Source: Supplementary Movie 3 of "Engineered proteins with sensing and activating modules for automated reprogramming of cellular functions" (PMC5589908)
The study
The authors build single proteins (iSNAPs) meant to both report tyrosine phosphorylation by FRET and switch on an enzyme, and test them in cultured cells, including macrophages meeting target cells that carry the "don't eat me" ligand CD47.

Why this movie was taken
It tests the construct in a live macrophage given real target cells. A mouse RAW264.7 macrophage expresses SIRPα Shp2-iSNAP: the CD47 receptor SIRPα (without its ITIM-containing tail) fused to a phosphorylatable peptide, ECFP, YPet and the phosphatase Shp2. Human red blood cells, which carry CD47, are coated (opsonized) with anti-red-cell IgG and added. Left: FRET/ECFP ratio; cold colours are low, hot colours high, brightness follows ECFP intensity, and a higher ratio is designed to report phosphorylation of the sensor. Right: DIC of the same field. The red cells carry no sensor. No clock or scale bar is visible in the frames supplied; frame interval not stated.

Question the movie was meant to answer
Does the FRET ratio in the macrophage change when it meets opsonized red cells, where and when, and what happens to the red cells?

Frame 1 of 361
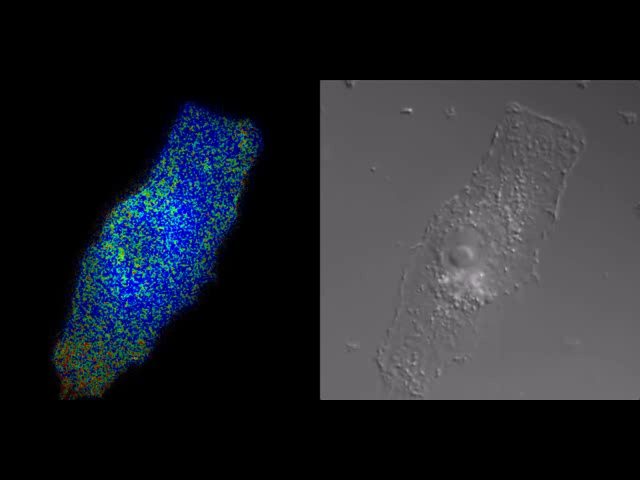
The macrophage is at rest, before it meets any target. In a normal macrophage, IgG on a red cell engages Fcγ receptors, Src-family kinases and Syk are activated, and actin pushes membrane around the prey. CD47 on the same prey binds SIRPα, whose phosphorylated ITIMs recruit Shp1 and Shp2 to restrain engulfment. Here the added SIRPα lacks that tail. By design, kinases recruited at a contact should phosphorylate the sensor peptide, which then binds Shp2's SH2 domains, raising FRET and releasing the phosphatase from autoinhibition. Opsonized red cells will thus present "eat me" and "don't eat me" signals together, testing whether the sensor responds where they touch. The cell's endogenous SIRPα is presumably still present.

The macrophage is well spread and elongated, with a thin, broad margin at one end, an intact nucleus with a prominent nucleolus, and many granules or vesicles around it. No recognizable red cell touches it. The ratio is mostly low, so the sensor is probably largely unphosphorylated, as expected without prey. The narrower end reads higher; this could be local basal kinase activity, but ECFP is dim there, so the ratio is noisy. This is the baseline for judging any contact-linked rise.

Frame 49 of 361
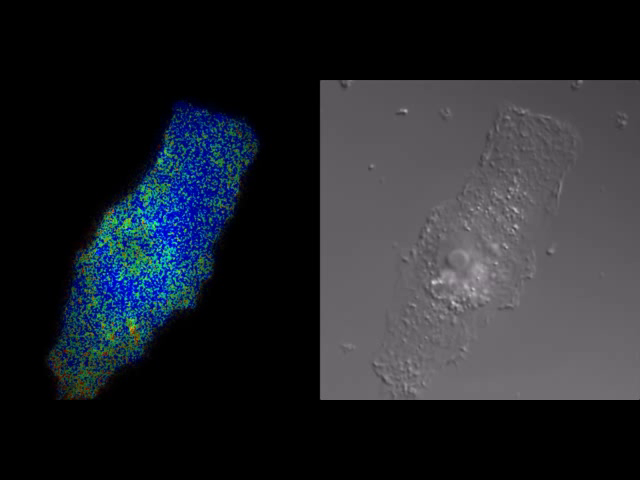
The macrophage is still unstimulated: no recognizable red cell has reached it, and the sensor shows no sustained, cell-wide rise. Most of the cell keeps a low ratio, so kinases and endogenous phosphatases probably hold the sensor peptide at low net phosphorylation. Small higher-ratio patches appear and fade near the nucleus and margins. A stronger one stands out in the narrower half in the last image of the interval. Each recorded image is held for about ten frames, so how long that patch lasts is unknown, and with no prey there it could be basal signalling, membrane or vesicle movement, or noise. The narrower end reads higher than the rest in every image so far, where ECFP is only about half as bright, so thin, dim cytoplasm explains it at least as well as a zone of kinase activity.

The cell is nevertheless active. Its side margins fold and shift slightly, probably through actin turnover, and granules rearrange around the nucleus, where rounded, vacuole-like bodies now stand out, though a focus change could contribute. It stays spread and barely moves, so this background motility alone does not produce a broad sensor response.

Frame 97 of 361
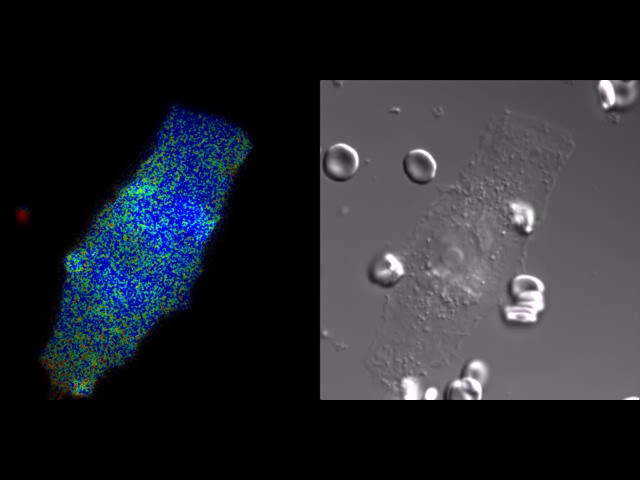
The macrophage has met its first prey, but it has not yet mounted a strong sensor response. Opsonized red cells arrive over this interval, some clumped or stacked, probably partly through IgG cross-linking. The earliest clumps reach the macrophage's margins or pass over it and then leave, so these brief encounters do not establish lasting adhesion. By now individual red cells lie against both side margins, and another sits at the narrower end. The two at the sides look buckled beside the free biconcave discs, perhaps from being gripped, though tilt could contribute.

At one side contact, the macrophage's sensor-bearing membrane forms a small rounded bulge matching the red cell's position, probably an early phagocytic cup driven by Fcγ-receptor signalling and actin. ECFP brightens at the opposite side contact too, which could mean SIRPα-sensor gathering at CD47 or simply folded, thicker membrane, but the ratio there is no higher than in the rest of the cell. Only the bulge reads modestly higher, within earlier flicker, so phosphorylation at the contacts remains unproven. No red cell is visibly engulfed.

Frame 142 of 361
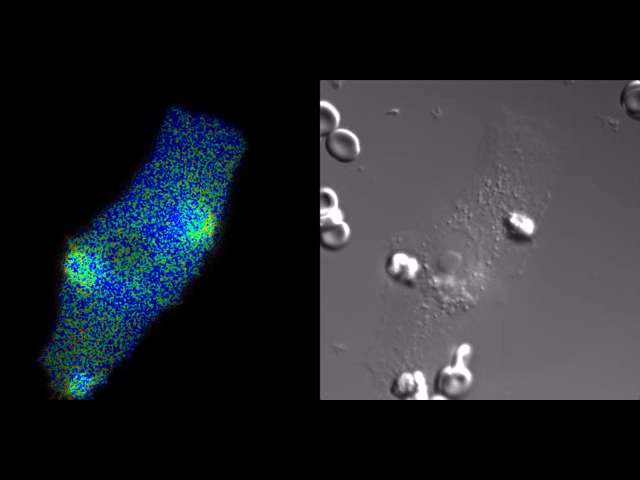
The macrophage now answers its prey where it grips them. The FRET ratio climbs at both side contacts, modestly at first and then clearly, and it holds above the earlier flicker while most of the cell stays low. The contacts came before this rise, which fits kinases gradually phosphorylating the sensor peptide there, probably Src-family kinases activated by Fcγ receptors, and SIRPα gathering at CD47. Clustering could also raise FRET between neighbouring sensors, so phosphorylation is supported but not proven, and Shp2 activity is not read out. At the narrow-end contact ECFP brightens, but the ratio does not rise. It falls from that dim end's earlier high readings, so sensor gathers there without a visible phosphorylation response.

Both gripped red cells crumple into compact, lobed bodies, while many free cells stay biconcave and a passing stack leaves without adhering. One shifts inward toward the nucleus; beside the other, ruffled or vesicular material gathers temporarily. This suggests actin-driven pulling and cup formation, though complete engulfment is not shown. A red cell lying clear of the macrophage's margin near the narrow end has a stalk with a rounded tip, so a red cell can take that shape without visible contact. The macrophage's side margins also draw in slightly.

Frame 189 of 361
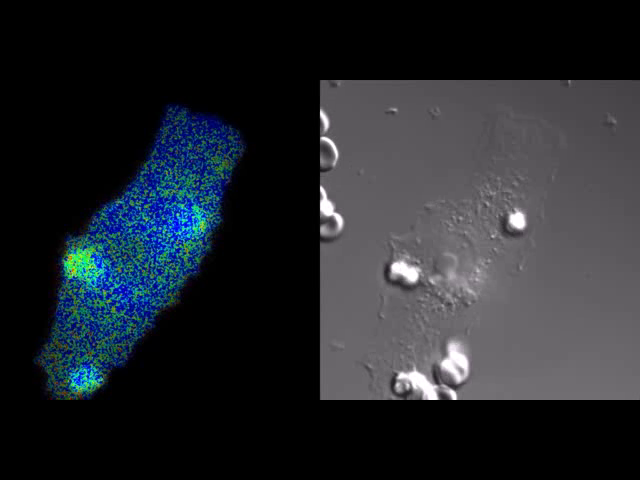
The macrophage's two side contacts now diverge, so each prey seems to signal on its own local timetable. At the contact nearer the nucleus, the FRET ratio strengthens early and holds, highest on the outer side by the end, consistent with continuing net phosphorylation of the sensor. At the opposite contact, the ratio fades toward the end although ECFP stays locally bright. The narrow-end contact is also ECFP-bright but mostly low in ratio, apart from one brief gain around frame 175. Sensor accumulation alone therefore does not set the ratio, which weakens, without excluding, the clustering explanation. The fading probably reflects phosphatases outpacing kinases. It resembles the same study's movie of a bone-marrow macrophage, whose ratio peaked while it took in a lymphoma cell and faded afterwards.

The red cell at the fading contact rounds into a small, compact body before most of that decline and sits slightly further inward, suggesting tight wrapping or uptake. The other stays lobed, ending as a two-lobed body. DIC cannot show whether membrane has sealed around either one. Near the narrow end, the stalked red cell moves up until its tip overlies the macrophage's margin. Elsewhere the ratio stays mostly low.

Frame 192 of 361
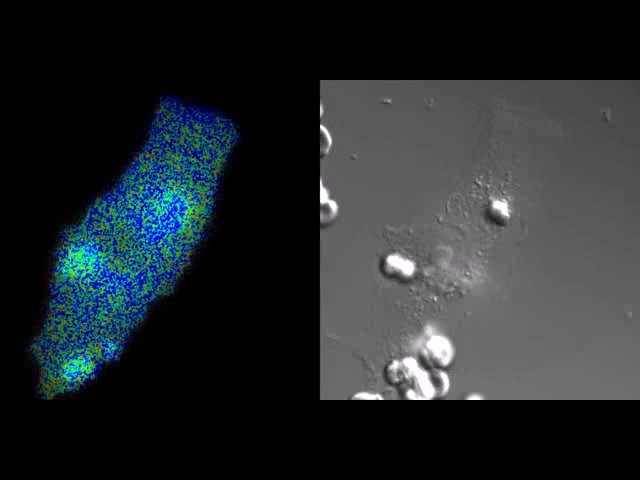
The macrophage's contact signals redistribute as it gains another prey at its edge. At the contact nearer the nucleus, the FRET ratio drops from its peak but stays above the surrounding cell. At the narrow end, the ECFP-bright contact again reads raised, as it briefly did around frame 175, though part of this is a rise across the whole cell. The stalked red cell has turned broadside and now lies against the margin there, its tip blurred, with a small ECFP-bright bulge beneath it. The bulge could be an early cup, but its ratio is not raised. Phosphatases may be gaining ground at the older contact while kinases act at the narrow end. This image is also shifted and refocused, so the full size of the change cannot be trusted, and because every image is held, its abruptness says nothing about speed.

The compact red cell at the opposite side lies further inward even after allowing for that shift, which supports retention and probably actin-driven transport or wrapping. The prey nearer the nucleus stays two-lobed and keeps its place. Neither is visibly broken down, and membrane sealing remains unresolved.

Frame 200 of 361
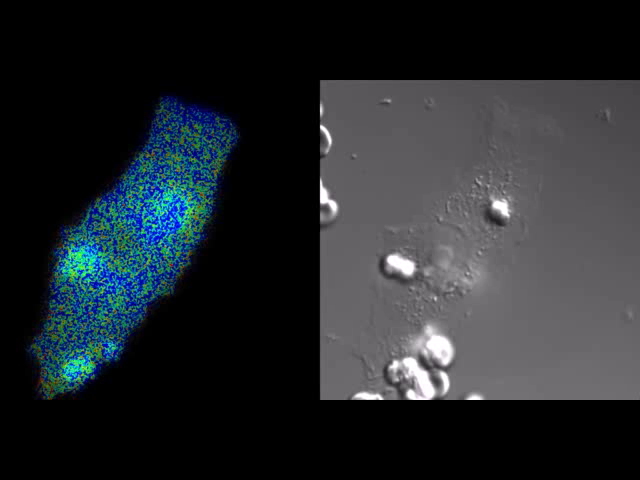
The macrophage shows nothing new here, because the image recorded at frame 192 is simply held through frame 200. The unchanged ratio, prey and narrow-end red cells therefore cannot show that kinases and phosphatases are balanced, that the prey are firmly gripped or wrapped, or that the possible early cup has stalled. The redistribution of contact signals still rests on that single shifted and refocused image, so a biological cause and an imaging cause both remain open.

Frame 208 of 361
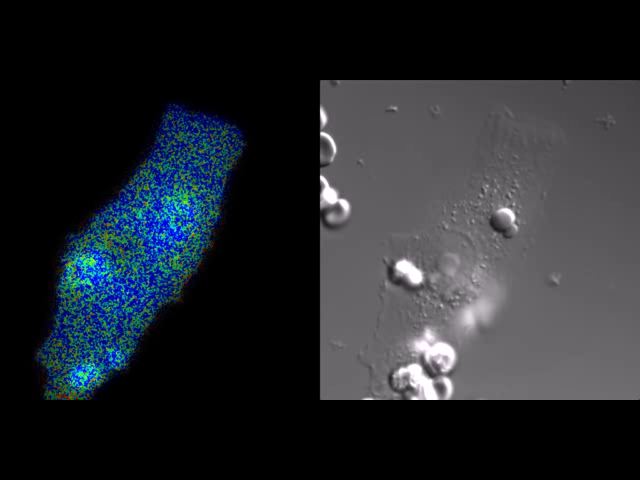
The macrophage keeps its prey, but the compact red cell takes on a new form: a smooth sphere with a small bud replaces the bright, lobed body. In red cells, rounding with budding can follow membrane loss or damage to the spectrin skeleton, so tight wrapping, nibbling by the macrophage or early phagosomal damage could explain it. Refocusing at the same step may exaggerate the change, and neither lysis nor a sealed phagosome is shown. The two-lobed prey barely changes.

Sensor ratio falls at the narrow end and shrinks to a smaller raised patch at the contact nearer the nucleus, while both remain ECFP-bright. Phosphatases may now be outpacing kinases without dispersing the sensor. The narrow-end gain noted earlier was therefore not sustained, and its possible cup still does not advance. Because these changes arrive in one step with a field shift, then hold with nearly identical speckle, they probably represent one new measurement rather than a followed decline.

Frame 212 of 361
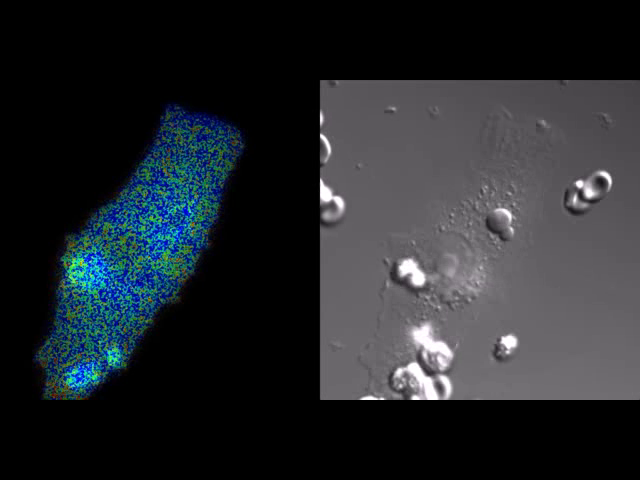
The macrophage keeps its prey while its newest contact begins to signal. The FRET ratio rises in the small ECFP-bright bulge beside the second narrow-end red cell, by more than the rise across the whole cell. Kinases may be outpacing phosphatases there, and an early cup becomes more plausible, though the ratio rise is modest and membrane closure is not shown. The outer side of the two-lobed prey's contact also reads slightly higher, but no more than the rest of the cell does, so a local recovery is not shown. Around the compact prey, ECFP is less concentrated, perhaps because SIRPα-sensor disperses or leaves after wrapping, or because focus changed.

The compact prey remains a smooth sphere with a bud through another refocusing, so its rounding was probably real. Both side prey lie slightly closer to the nucleus, which would fit actin-driven pulling, but the shift is small.

Blurred bodies near the margin are gone, so they had not adhered firmly. A crumpled red cell now lies outside the macrophage, so crumpling alone, which earlier notes linked to grip, is weaker evidence for it.

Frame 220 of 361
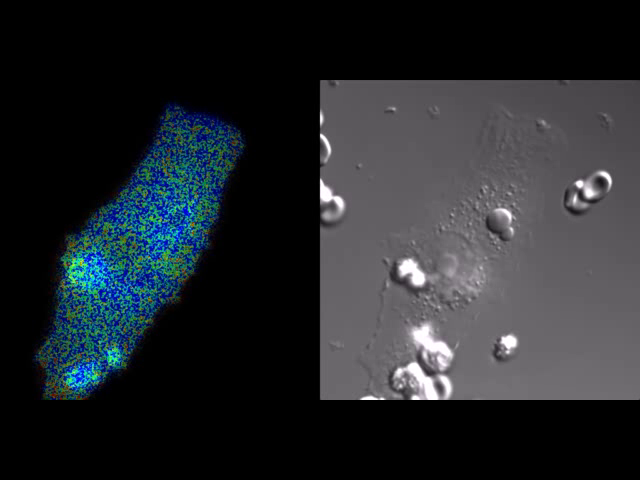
The macrophage shows no new step, because the image recorded at frame 212 is still being held. The prey's unchanged shapes, the raised ratio in the narrow-end bulge and the unmoving red cell beside it therefore carry no new evidence about stable prey, continuing phosphorylation or cup growth. The small differences in sharpness at the nucleolus and margins come from video compression rather than focus or cell remodelling.

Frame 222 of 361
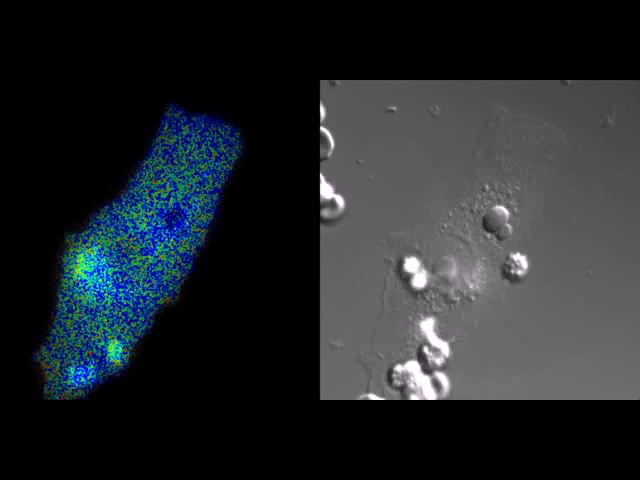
The macrophage now signals more strongly at two active grips, while the compact prey looks increasingly like internal cargo. The FRET ratio rises on the outer side of the two-lobed prey's contact and in the small narrow-end bulge, consistent with kinases gaining ground over phosphatases at both. The first narrow-end contact stays low.

The two-lobed red cell tightens into two rounded lobes joined by a thin waist, perhaps through actin-driven squeezing, though refocusing sharpens it. Beside the bulge, the red cell's stalk comes back into focus as a tongue pointing toward the nucleus. That cell had a stalk before it met the macrophage, so the tongue is not evidence of pulling.

ECFP around the compact, still-budded prey has fallen with each image since frame 202, and a dark, low-ratio hole now lies there. The prey probably displaces sensor-bearing cytoplasm or membrane without a sensor-rich coat, which favours uptake, but haemoglobin absorption could also darken it and sealing remains unproven.

A spiky red cell lies at or just outside the nearby margin without a local sensor response, so proximity alone is not enough.

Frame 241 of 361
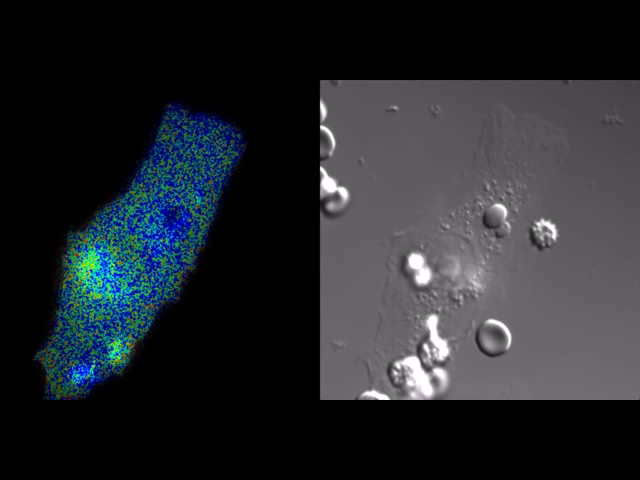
The macrophage keeps working on the prey it already holds, while the spiky red cell proves to have been only a neighbour. That cell drifts off into free medium, still spiky, so its crenation needs no macrophage grip. Its missing sensor response probably meant it had no firm contact, making it a weaker test of proximity than I suggested at frame 222.

Beside the small narrow-end bulge, the red cell's tongue thins into a stalk with a rounded tip pointing toward the nucleus. It had a similar stalk before contact, so this may be its own shape turning into view as much as squeezing by actin, and no fragment separates. The bulge keeps its raised ratio while its ECFP dims slightly, so the contact probably still signals.

The two-lobed prey moves slightly inward and its high-ratio patch strengthens and lies closer over it, consistent with signalling membrane travelling with prey. The ECFP hole near the compact prey persists, still favouring uptake. A newly arrived biconcave cell remains undeformed. All of this appears in one new image, leaving rates unknown.

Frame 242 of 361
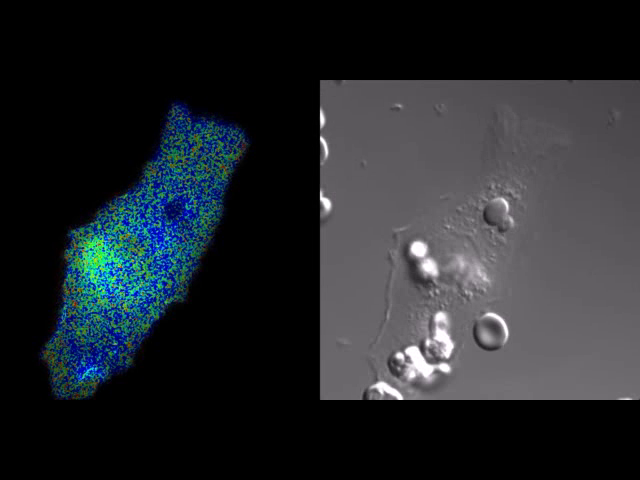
The macrophage loses its separate sensor bulge at the narrow end but keeps the red cell beside it. ECFP and ratio there fall to the cell's background or below, so the possible early cup may have flattened, or closed and dispersed its sensor. That cell's thin stalk is now a broader column still joined to its body. A neighbouring prey cell has a short stalk and bud pointing away from the nucleus, so such deformation need not mean inward pulling.

At the two-lobed prey, the raised ratio spreads into a broader, less concentrated patch, perhaps as signalling membrane redistributes. The ECFP hole near the compact prey becomes more compact and darker, so internal cargo remains likely. One side margin forms a sharper fold and the broad end becomes notched, suggesting actin remodelling, though refocusing contributes. The spiky cell has left, while the biconcave neighbour stays undeformed. More moves between these two images than usual, so a longer wait before this one is possible but not shown.

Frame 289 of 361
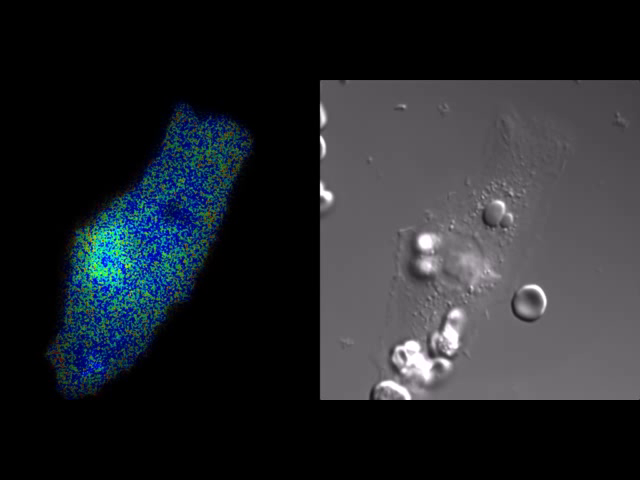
The macrophage now keeps its strongest signal around the two-lobed prey while the narrow-end contacts fall quiet. Raised FRET ratio lasts through four newly recorded images, so net phosphorylation there is probably sustained. The signal spreads from the outer side until it lies over and around the prey, with a lower-ratio centre for part of the interval. Sensor-bearing membrane may be wrapping the prey, although the prey could also distort light from the cell. Its lobes realign but stay joined. The lobe toward the narrow end dims and blurs in DIC while its partner stays bright, which could be early haemoglobin loss or that lobe leaving focus.

The compact prey's bud swings to one side and its neck sharpens, which suggests it can turn within its enclosure. The ECFP hole there grows slightly shallower by the end but persists, so it still favours uptake. At the narrow end, the last ECFP-bright spot dims without a ratio response, while the column-shaped cell tilts without shedding a fragment. The biconcave neighbour moves away undeformed, so it had not been firmly captured.

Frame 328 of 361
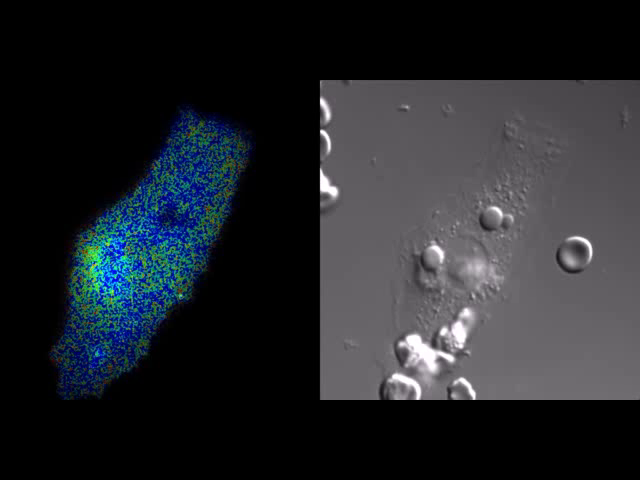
One lobe of the two-lobed prey loses almost all its DIC contrast in the first new image of this interval, at frame 292, and it does not return. A faint rounded outline remains, then by the end an uneven patch beside the surviving lobe. Haemoglobin gives a red cell most of its refractive contrast, so the lobe probably lysed into a ghost. This would be the first hint of prey breakdown, perhaps inside a phagosome. The surviving lobe neither grows nor changes focus in that image, which makes merger or a focus change less likely. In the last image the survivor itself turns from a brilliant body into a crisp-edged, less brilliant one, much as the compact prey did at frame 208, perhaps by sinking into the cell or by refocusing.

The raised FRET ratio persists and strengthens on the outer side in the same image that the lobe is lost, while the side facing the nucleus ends ECFP-bright but low in ratio. Net phosphorylation thus seems polarized around the prey, with kinases probably dominating outside and phosphatases inside.

The compact prey keeps its bud and shows no such loss, and its ECFP hole deepens. Narrow-end red cells remain attached without clear engulfment or a strong ratio response.

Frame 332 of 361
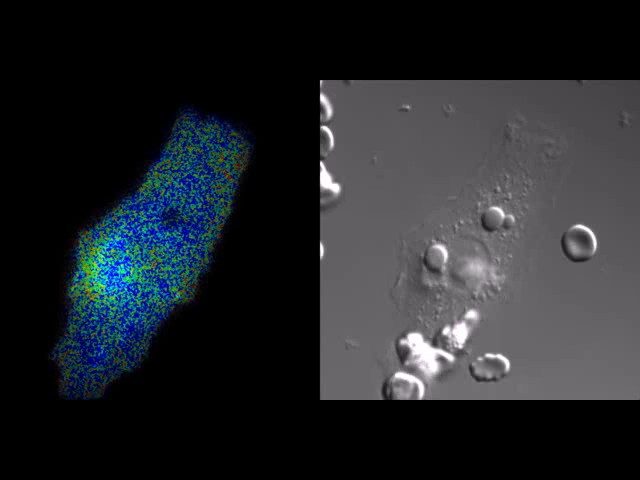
The macrophage still holds both side prey, and the damaged one has not recovered its lost lobe. The surviving lobe stays smooth and rounded, while the uneven patch beside it keeps little contrast even though the neighbouring granules now look sharper. Its persistence through this slight refocusing makes lysis into a ghost more likely than a simple loss of focus, although merger with the surviving lobe remains possible.

Around this prey, the raised FRET ratio still forms a band on the outer side, bordering an ECFP-bright, low-ratio zone toward the nucleus. The phosphorylation pattern therefore probably remains polarized, although haemoglobin and overlapping membrane could distort it. The compact prey keeps its bud and ECFP hole, with no sign of breakdown.

At the narrow end, a small ECFP-bright spot fades while the red cells remain attached, so adhesion outlasts local sensor accumulation. A crenated cell nearby shifts its position freely, which suggests that it has not been captured.

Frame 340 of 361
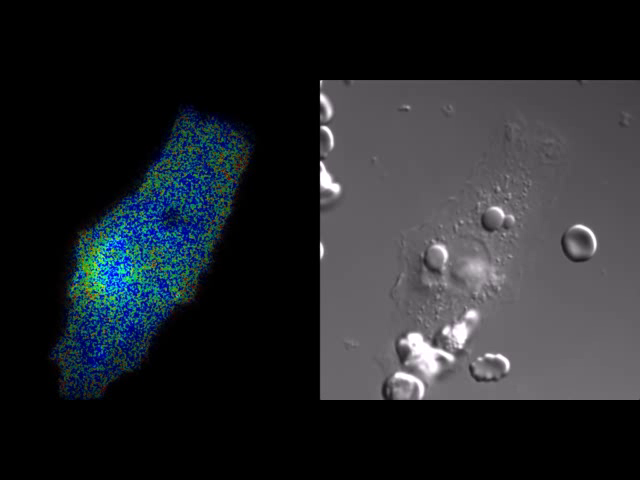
The macrophage shows no new step, because the image recorded at frame 332 is still being held. The unchanged prey, narrow-end red cells and polarized ratio neither strengthen nor weaken the case for uneven phosphorylation around the damaged prey. They also cannot show whether the remaining lobe resists lysis or whether phagosomal processing has paused.

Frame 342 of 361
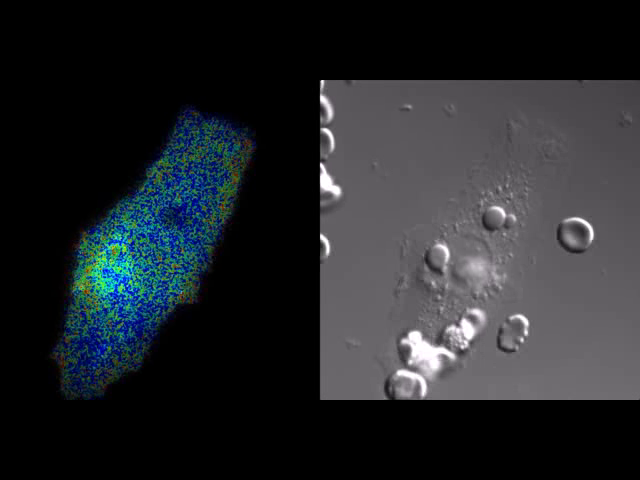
The macrophage's sensor response around the damaged prey is now less polarized. In this new image the ECFP-bright zone facing the nucleus, previously low in ratio, reads moderately higher, nearly merging with the still-raised outer side, although a small low-ratio patch remains within it. Kinases may be gaining ground there, or signalling membrane may have redistributed around the prey, so the inside–outside split I inferred at frames 328 and 332 was probably less stable than I suggested. The surviving lobe and low-contrast patch persist, so breakdown has not visibly advanced.

The compact prey keeps its bud and its ECFP hole, which still favours internal cargo.

At the narrow end, the column-shaped red cell's tip broadens into a rounded end, while the pebbled body beside it becomes clearer. Nothing detaches and no local sensor response appears, so flexing or tilting of an attached cell is likelier than a new engulfment step. The crenated neighbour turns and drifts, confirming that it is free. These changes arrive in one step, leaving their speed unknown.

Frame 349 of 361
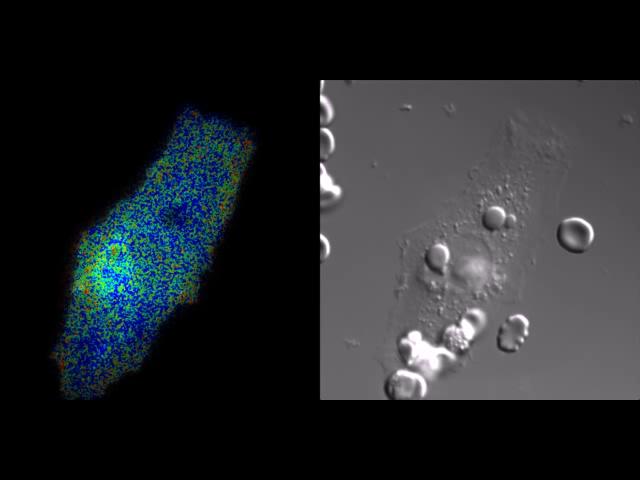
The macrophage shows no new step in uptake or breakdown, because the image recorded at frame 342 is still being held. The slightly crisper granules and margins come from video compression rather than focus or actin remodelling, and the unchanged ratio adds no evidence of sustained phosphorylation.

That image does hold one telling contrast. The ECFP-bright zone lies near the damaged prey's low-contrast patch, whereas the intact compact prey lies at the dark hole. This would fit sensor-rich membrane around a haemoglobin-depleted ghost, with the intact prey displacing sensor or absorbing light, but membrane overlap could also explain it.

